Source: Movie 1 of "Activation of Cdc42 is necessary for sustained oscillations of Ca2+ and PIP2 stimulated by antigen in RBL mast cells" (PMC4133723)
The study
The authors use RBL-2H3 rat mast cells and B6A4C1, a chemically mutagenised RBL subline, to ask what the Rho GTPase Cdc42 does in responses to antigen that crosslinks IgE bound to its receptor, FcεRI.

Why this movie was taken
It shows the calcium response of individual living cells, probably the non-mutant RBL-2H3 line. Cells were transfected by electroporation with the calcium sensor GCaMP3 (green, brighter when cytoplasmic calcium rises) and sensitised with anti-DNP IgE. Antigen (multivalent DNP-BSA, 0.2 µg/ml) was added just before the movie begins. Single-panel confocal view, 40× water objective, 37°C. The printed clock runs from 0 to 538 s over 270 frames, so about 2 s per frame. No scale bar is given.

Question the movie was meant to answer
How does cytoplasmic calcium in individual cells behave over the minutes after antigen is added, and does it differ from cell to cell?

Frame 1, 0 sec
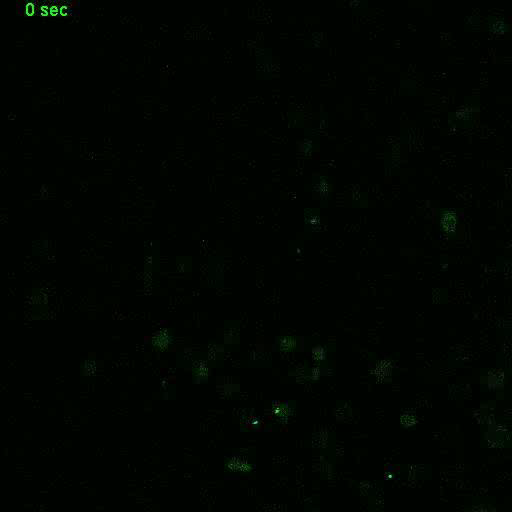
RBL-2H3 mast cells carry IgE on their high-affinity receptor, FcεRI, and this IgE recognises DNP. From other work, multivalent DNP-BSA crosslinks these IgE-receptor complexes, and the kinases Lyn and Syk then activate phospholipase Cγ. The IP3 it makes opens channels in the endoplasmic reticulum, and the emptied store, sensed by STIM1, opens Orai1 channels in the plasma membrane. Pumps push calcium back into the store and out of the cell, so the balance of release, entry and removal can give spikes, oscillations or a plateau. This calcium helps drive granule secretion. GCaMP3 reports the cytoplasmic level in each transfected cell, so the movie can show when each cell responds and in what pattern, which a population average would blur.

At clock 0 the cells are still near rest, although antigen has just been added. Most are barely detectable, and even the brightest, scattered through the lower half and one near the right edge, are faint until brightened, as expected for GCaMP3 at resting calcium. Their unequal brightness probably reflects uneven sensor uptake at electroporation, though slightly raised calcium in a few cannot be excluded from one frame. Each cell is therefore best judged against its own starting level.

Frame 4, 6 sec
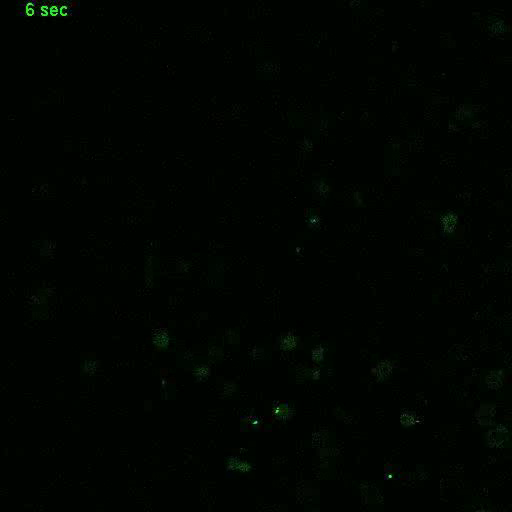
The mast cells stay at their starting calcium level through the first 6 seconds: no cell's GCaMP3 signal rises beyond frame-to-frame flicker, and the brighter cells keep about the same rank. Antigen is already present, so this is probably the lag before the response. DNP-BSA must reach the cells and gather enough IgE receptors, and Lyn, Syk and phospholipase Cγ must then act in turn before IP3 is high enough to open the store channels. In other work on RBL cells, this delay commonly lasts from several seconds to a minute or more and varies between cells. A small early rise could still be hidden, because GCaMP3 is dim near resting calcium.

The steady differences between cells fit unequal sensor content better than brief calcium spikes under way at the start, though a constantly raised level in a few cells remains possible. Many cells could also lie partly out of the focal plane, which would dim them without any difference in calcium, so these frames give only a provisional baseline.

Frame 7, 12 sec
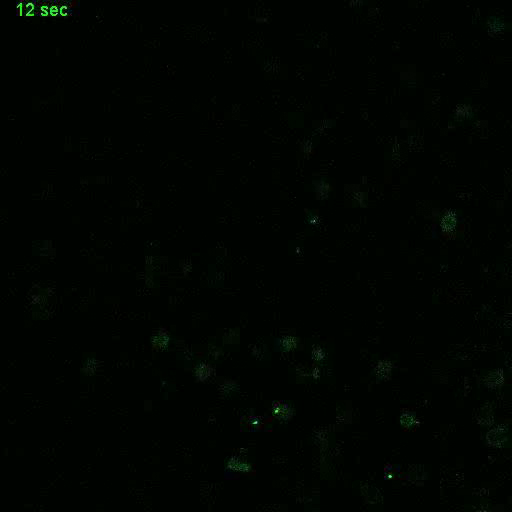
The mast cells are still in the lag before their calcium response: by 12 seconds no cell's GCaMP3 signal has made a sustained climb above its baseline. A few faint cells in the lower cluster look slightly fuller than at 6 seconds, but the difference is no larger than the flicker between frames, and compression distorts signals this dim, so it cannot be counted as the start of a response.

The absence of a rise suggests that store release has not yet become large enough in any visible cell to lift bulk cytoplasmic calcium detectably. Receptor crosslinking and early Lyn and Syk signalling may already be under way, since GCaMP3 reports only the calcium step downstream of them. Slow antigen mixing could also account for the quiet, and these frames cannot separate the two. Cells that will respond and cells that will not still look alike.

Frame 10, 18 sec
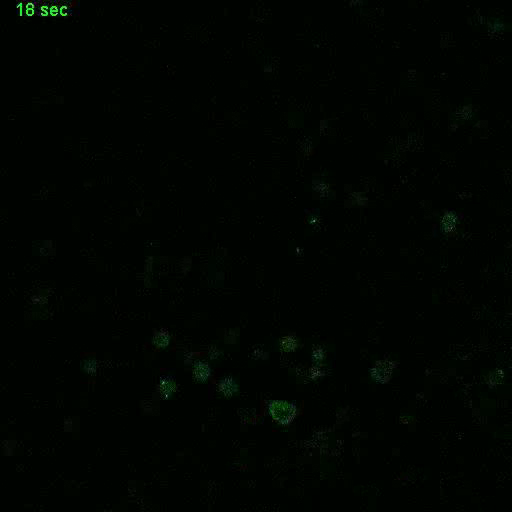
No mast cell shows a trustworthy calcium response by 18 seconds, so the population is probably still in its lag. From 12 to 16 seconds every cell stays level. In the single step to 18 seconds a few lower cells brighten: the large lower cell by about 40%, two cells of the lower cluster by about 1.7- and 2.5-fold, and a faint cell at the cluster's lower left nearly four-fold. The bright cell near the right edge and the faint upper cells do not change.

If those rises were calcium, these cells would be the first to make enough IP3 to open their store channels. However, several bright objects, including an elongated one below the cluster, vanish or nearly vanish in the same step. Pumps could not clear them all together, so a focus shift, fluid movement or recording break is the likelier cause, and it would also bring other cells into view. Some of the vanishing objects may have been loose cells or debris. A true spike in the faint lower-left cell cannot be excluded, but one frame is not enough to call it.

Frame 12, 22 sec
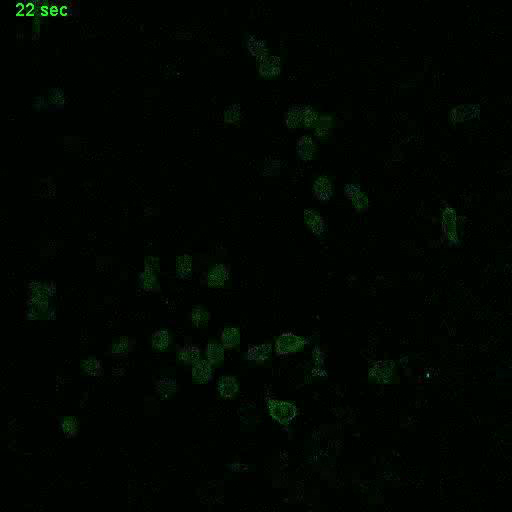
The mast cells come back into view here rather than respond. At 20 seconds the GCaMP3 signal of every cell drops to background for one frame, below even the resting level, and at 22 seconds nearly all cells are present at once, many of them two- to five-fold brighter than at 18. Calcium removal cannot make all cells vanish together, and IP3-driven release would not restart them in step, so the recording was interrupted, probably by refocusing or by handling linked to antigen addition. The study's other movie also goes dark for several seconds early on.

The bright cell near the right edge is about as bright as before, while its neighbours step up. A uniform gain change would lift all cells alike, so a shift of focal plane fits better: cells that lay out of focus are now sampled through their bodies. Their new level is therefore probably close to rest, with the differences mainly reflecting how much sensor each cell carries. Receptor crosslinking and early Lyn and Syk signalling may be under way, but this sensor cannot show them, and a small true rise during the break would be missed.

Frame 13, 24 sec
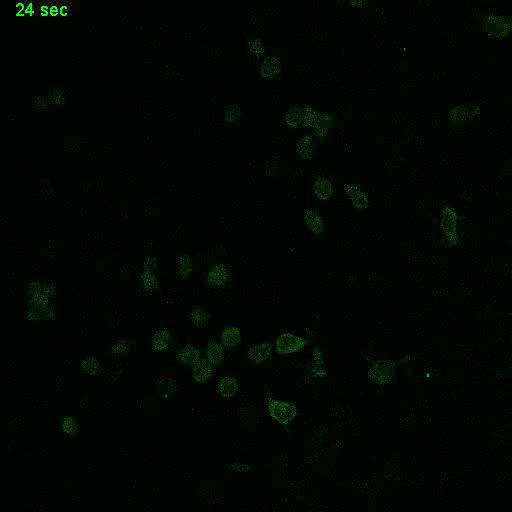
The mast cells are level between 22 and 24 seconds: almost every visible cell, in the upper group and in the lower cluster, keeps its GCaMP3 signal to within a few grey levels. With no cell seen climbing to this level before the break, the simplest reading is that calcium is still near rest and the cells remain in the lag, rather than holding a plateau in which entry matches removal. Since the signal steps up across the field together and then stays flat, it resembles a change of view more than many independent responses.

A cell in the upper right corner, not detectable at 22 seconds, is visible at 24 and is about as bright as its steady neighbours. It is more likely to be a late-refreshed part of the recording than a cell that has just fired. These levels are a better baseline than the first 18 seconds, and a true response should now appear as a rise in one cell while others stay put. Signalling upstream of calcium may already be running unseen.

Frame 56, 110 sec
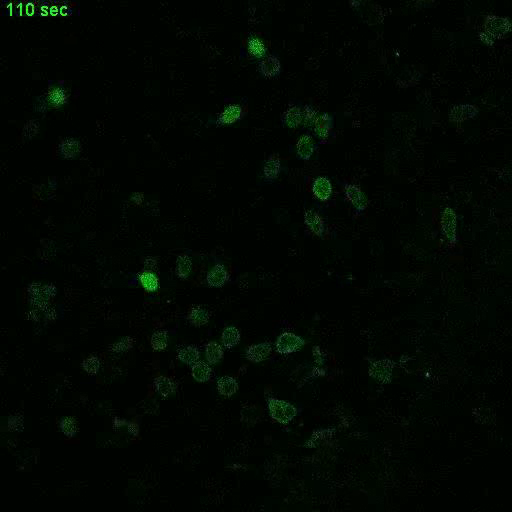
Mast cells of the upper group and a few elsewhere have begun repeated calcium spikes, each starting at its own time. The first secure response is an upper-group cell that jumps about four-fold at 30 seconds; others follow one by one, most by 62 and the last of this set by about 82 seconds. This spread of lags probably reflects how soon each cell gathers enough crosslinked receptors and IP3. Spikes last about 8 seconds at half height, recur after roughly 18 to 26 seconds, and fall back to the starting level. Probably IP3 receptors open, rising calcium helps shut them, and pumps clear it while Orai1 entry refills the stores.

One cell left of the upper group is bright at 88 to 92 seconds, fades by 96 to 104 and is bright again by 108 to 110. Different phases among neighbours suggest cell-autonomous timing, though several upper cells overlap between about 96 and 104 seconds, which leaves local signalling possible.

Most lower-cluster cells stay flat through 110 seconds. Cells just above the cluster and a faint one at its lower left do spike, so a simple delay in antigen reaching that area is unlikely.

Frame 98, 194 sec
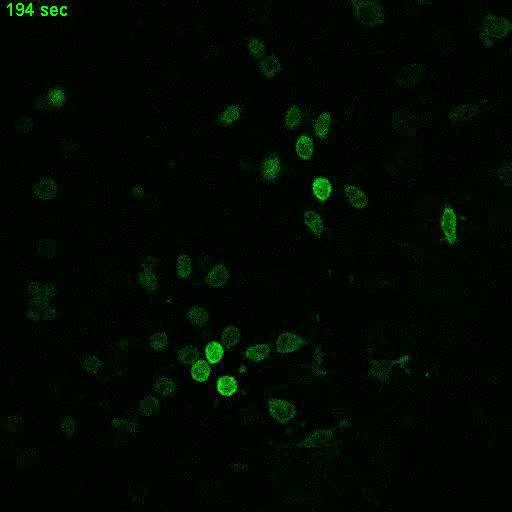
The calcium response has spread: lower-cluster mast cells that were flat at 110 seconds are now spiking. They join one by one, the first near 146 seconds, several between 156 and 168, and two more near 182 and 190. They reach full-size spikes at once, so each cell probably crosses an IP3 threshold for regenerative release rather than warming up gradually. One cell in the cluster's centre peaks near 172 seconds, is low by 180 and fires again by 192.

The cells that started earlier keep their rhythm, with about 24 seconds between spikes; the elongated cell near the right edge fires near 116, 142, 166 and 186. Most troughs stay low more than three minutes after antigen, so removal still outpaces delivery between spikes. Sustained receptor signalling probably keeps IP3 high enough to retrigger release, with Orai1 entry refilling the stores. Different starting times could reflect receptor number or crosslinking.

Cluster neighbours start and peak in scattered order, favouring independent oscillators over a travelling wave, though secreted signals such as ATP could still influence them. The teardrop-shaped cell, the large lower cell and the cell above the cluster have not yet fired.

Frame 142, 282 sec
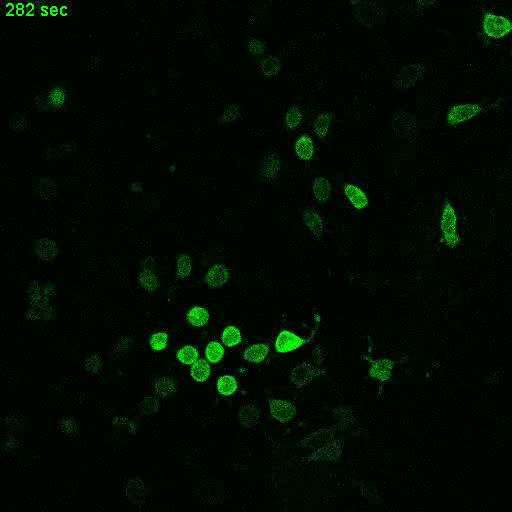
The last quiet mast cells have joined. The teardrop-shaped cell first fires near 208 seconds, the large lower cell near 222 and the cell above the cluster near 230. These late starters fire seldom at first, with 46 to 54 seconds between their first two spikes, perhaps because IP3 or store refilling is still building.

Lower-cluster neighbours now fire partly together. Eight of eleven peak between about 256 and 266 seconds, the large lower cell and the cell above the cluster fire alone near 274 to 276, and most of the cluster rises together at 278 to 280. Secreted ATP, which can carry calcium signals between mast cells, could align them, but rhythms of similar period would also coincide now and then.

The teardrop cell's thin process lights up for a few seconds near 198, 230 and 244 with no body spike, rises with the body near 260, and stays bright from 272 until the body fires at 280. Calcium can probably be released locally there, though sideways movement or focus could contribute.

The upper-right corner cell stays high from about 246, perhaps because Orai1 entry matches removal. Most others return to low troughs.

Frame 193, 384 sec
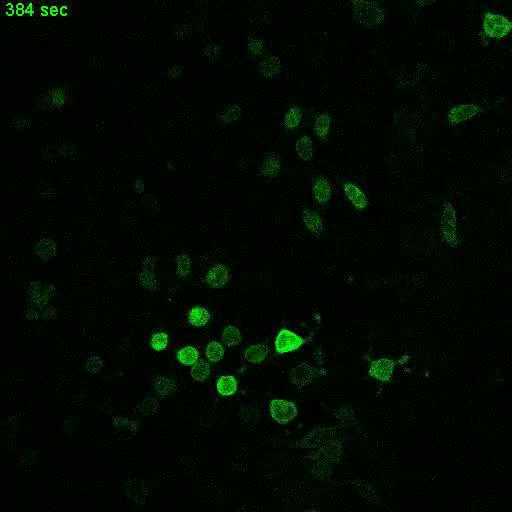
More than six minutes after antigen, the lower-cluster mast cells still make large calcium spikes, but the upper group is weakening: its typical spike is now about two thirds of its early height, while its troughs stay near rest. Bleaching would dim the troughs too, so less calcium is probably delivered per spike, perhaps through falling IP3 or incomplete store refilling.

The alignment seen in the lower cluster near 280 seconds has dissolved. Two touching cells at its left side now fire in opposition: one is bright at 360 to 364 seconds, low by 368 and high again by 380 to 384, while its neighbour peaks from about 370 to 376 and is dim by 384. Separate rhythms meeting by chance would explain the earlier coincidence better than lasting ATP coordination, though weak coupling remains possible.

Patterns also diverge. The large lower cell holds a strong spike from about 360 to 370, then falls, perhaps as its IP3 receptors shut and pumps catch up. The teardrop-shaped cell has been mostly high since 280, dipping near 320, and the upper-right corner cell, after its own dip near 324, is also high, probably because Orai1 entry balances removal.

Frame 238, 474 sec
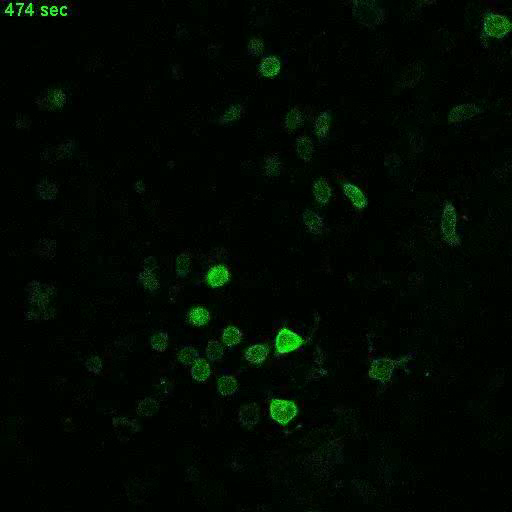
Nearly eight minutes after antigen, the mast cells still spike, but the two groups have parted. In the lower cluster spikes stay close to full height, so receptor signalling and store refilling continue there. In the upper group a typical spike is now under half its early height, and the cells that began earliest have faded most, as if release or refilling is running down. One round upper cell still fires strongly: it stays dim until 470 seconds and is bright at 472 to 474.

The cell above the lower cluster has broadened its spikes: it stays high from 388 to about 408 seconds and again from 446 to 474, perhaps because Orai1 entry now better matches removal. The large lower cell rises sharply by 456 but falls only partly through 472, consistent with regenerative IP3-receptor release followed by slower clearance, though GCaMP3's own decay may prolong the fall. The teardrop-shaped cell dips from 460 to 464 without reaching rest, so it oscillates on a raised level.

The two touching cells at the cluster's left are still about half a cycle apart, one peaking near 456 to 460 and the other near 464 to 468. Several others rise together by 456 while the cluster's top cell fades, so any coupling remains partial.

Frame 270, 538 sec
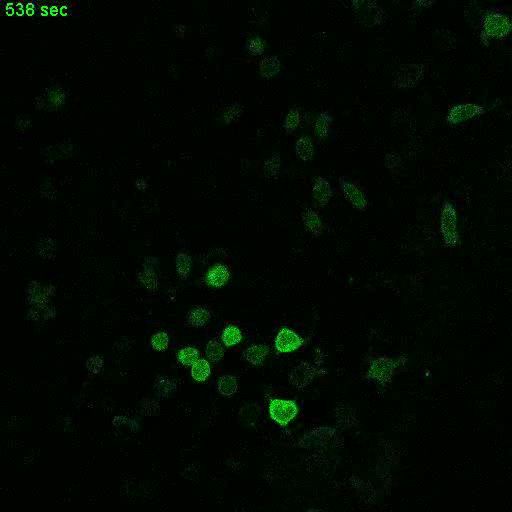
The mast cells are still oscillating at the end of the movie, about nine minutes after antigen, though no longer equally. Lower-cluster spikes are nearly as tall as before, while a typical upper-group spike is about a third of its early height and the round upper cell has been silent since its spike near 474. Because baselines have not dimmed, the upper cells probably release less calcium, through weaker receptor signalling or poorer refilling. The elongated cell in the upper right is an exception: it peaks near 510, is low from 520 to 528 and is high again by 536 with most of its early size.

In the lower cluster, a central cell peaks near 516 and the one below it near 520, while others trough and then fire by 532 to 536. The touching pair now peaks within about 2 seconds of each other, near 486 and near 510, having been half a cycle apart before. Separate oscillators with slightly different periods would drift like this, though weak coupling remains possible.

The large lower cell, back up by 514 after a trough near 500, and the cell above the cluster stay raised with shallow dips. Cells sharing the same antigen thus differ in rhythm and pattern, which an average would hide.

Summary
Antigen crosslinks IgE-bound FcεRI on mast cells. From other work, this activates Lyn, Syk and phospholipase Cγ; IP3 then releases stored calcium, Orai1 channels admit more, and pumps remove it. GCaMP3 shows only the resulting cytoplasmic level.

No response is secure in the first 28 seconds. Every cell goes dark for one frame at 20 seconds and returns at a flat, usually higher level, which is a recording break, probably refocusing, and not a calcium rise. The first secure spike is at 30 seconds in the upper group, whose members then start one by one until about 82 seconds. Spikes last about 8 seconds and recur roughly every 18 to 26. The lower cluster stays flat until 146, joins cell by cell, and its last members (the teardrop-shaped cell, the large lower cell and the cell above the cluster) first fire near 208, 222 and 230 seconds. Spiking continues to 538 seconds, but upper-group spikes shrink to about a third of their early height while lower-cluster spikes stay large.

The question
The movie answers the question well. Once started, individual cells produce repeated calcium spikes for minutes, about 10 to 22 each in the cells followed. Published imaging of antigen-stimulated RBL cells found 94% responding, with an average of 12 oscillations in 10 minutes (PMC3701878). Cells clearly differ: first spikes range from 30 to 230 seconds, spikes may be brief or prolonged, and some run down while others do not. Neighbours can start minutes apart, and early starters lie just above and beside the quiet lower cluster, so a simple delay in antigen reaching that area is unlikely to explain the lag.

The study's other movie looks different: most cells make one broad rise at about 24 to 34 seconds and then fire weakly or seldom. This fits the paper's description of RBL-2H3 oscillations and B6A4C1 responses, so this movie is probably the non-mutant line. Neither movie has an antigen-free control, and the break at 20 seconds could hide an early response, so antigen dependence is inferred.

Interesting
First, late-starting lower cells speed up. The gap between their first two spikes is typically 40 to 50 seconds, and later gaps are 20 to 25; the large lower cell goes from about 50 to 30 to 24. The large, teardrop-shaped and above-cluster cells then broaden to long elevations. Growing IP3 or Orai1 entry could cause this. I am confident of the pattern, not the cause; blocking Orai1 or removing external calcium mid-response would test it.

Second, early-starting upper cells run down, although their baselines and a steady non-spiking cell do not dim. That argues against bleaching and suggests falling IP3, receptor desensitisation or poor store refilling. Adding fresh antigen late, or measuring store content, would separate these.

Third, the teardrop-shaped cell's thin process lights up near 198, 230 and 244 seconds without a body spike, and from 272 before the body fires at 280. Release may begin there, but movement and focus are not excluded. Faster volume imaging with a calcium-insensitive reference dye would test it.

Fourth, lower-cluster neighbours align near 280 seconds, and a touching pair drifts from opposed firing at about 300 to 470 seconds to nearly shared firing by 486 to 512. Similar independent rhythms seem likelier than ATP coupling. Phase analysis with apyrase or purinergic blockers could distinguish them.

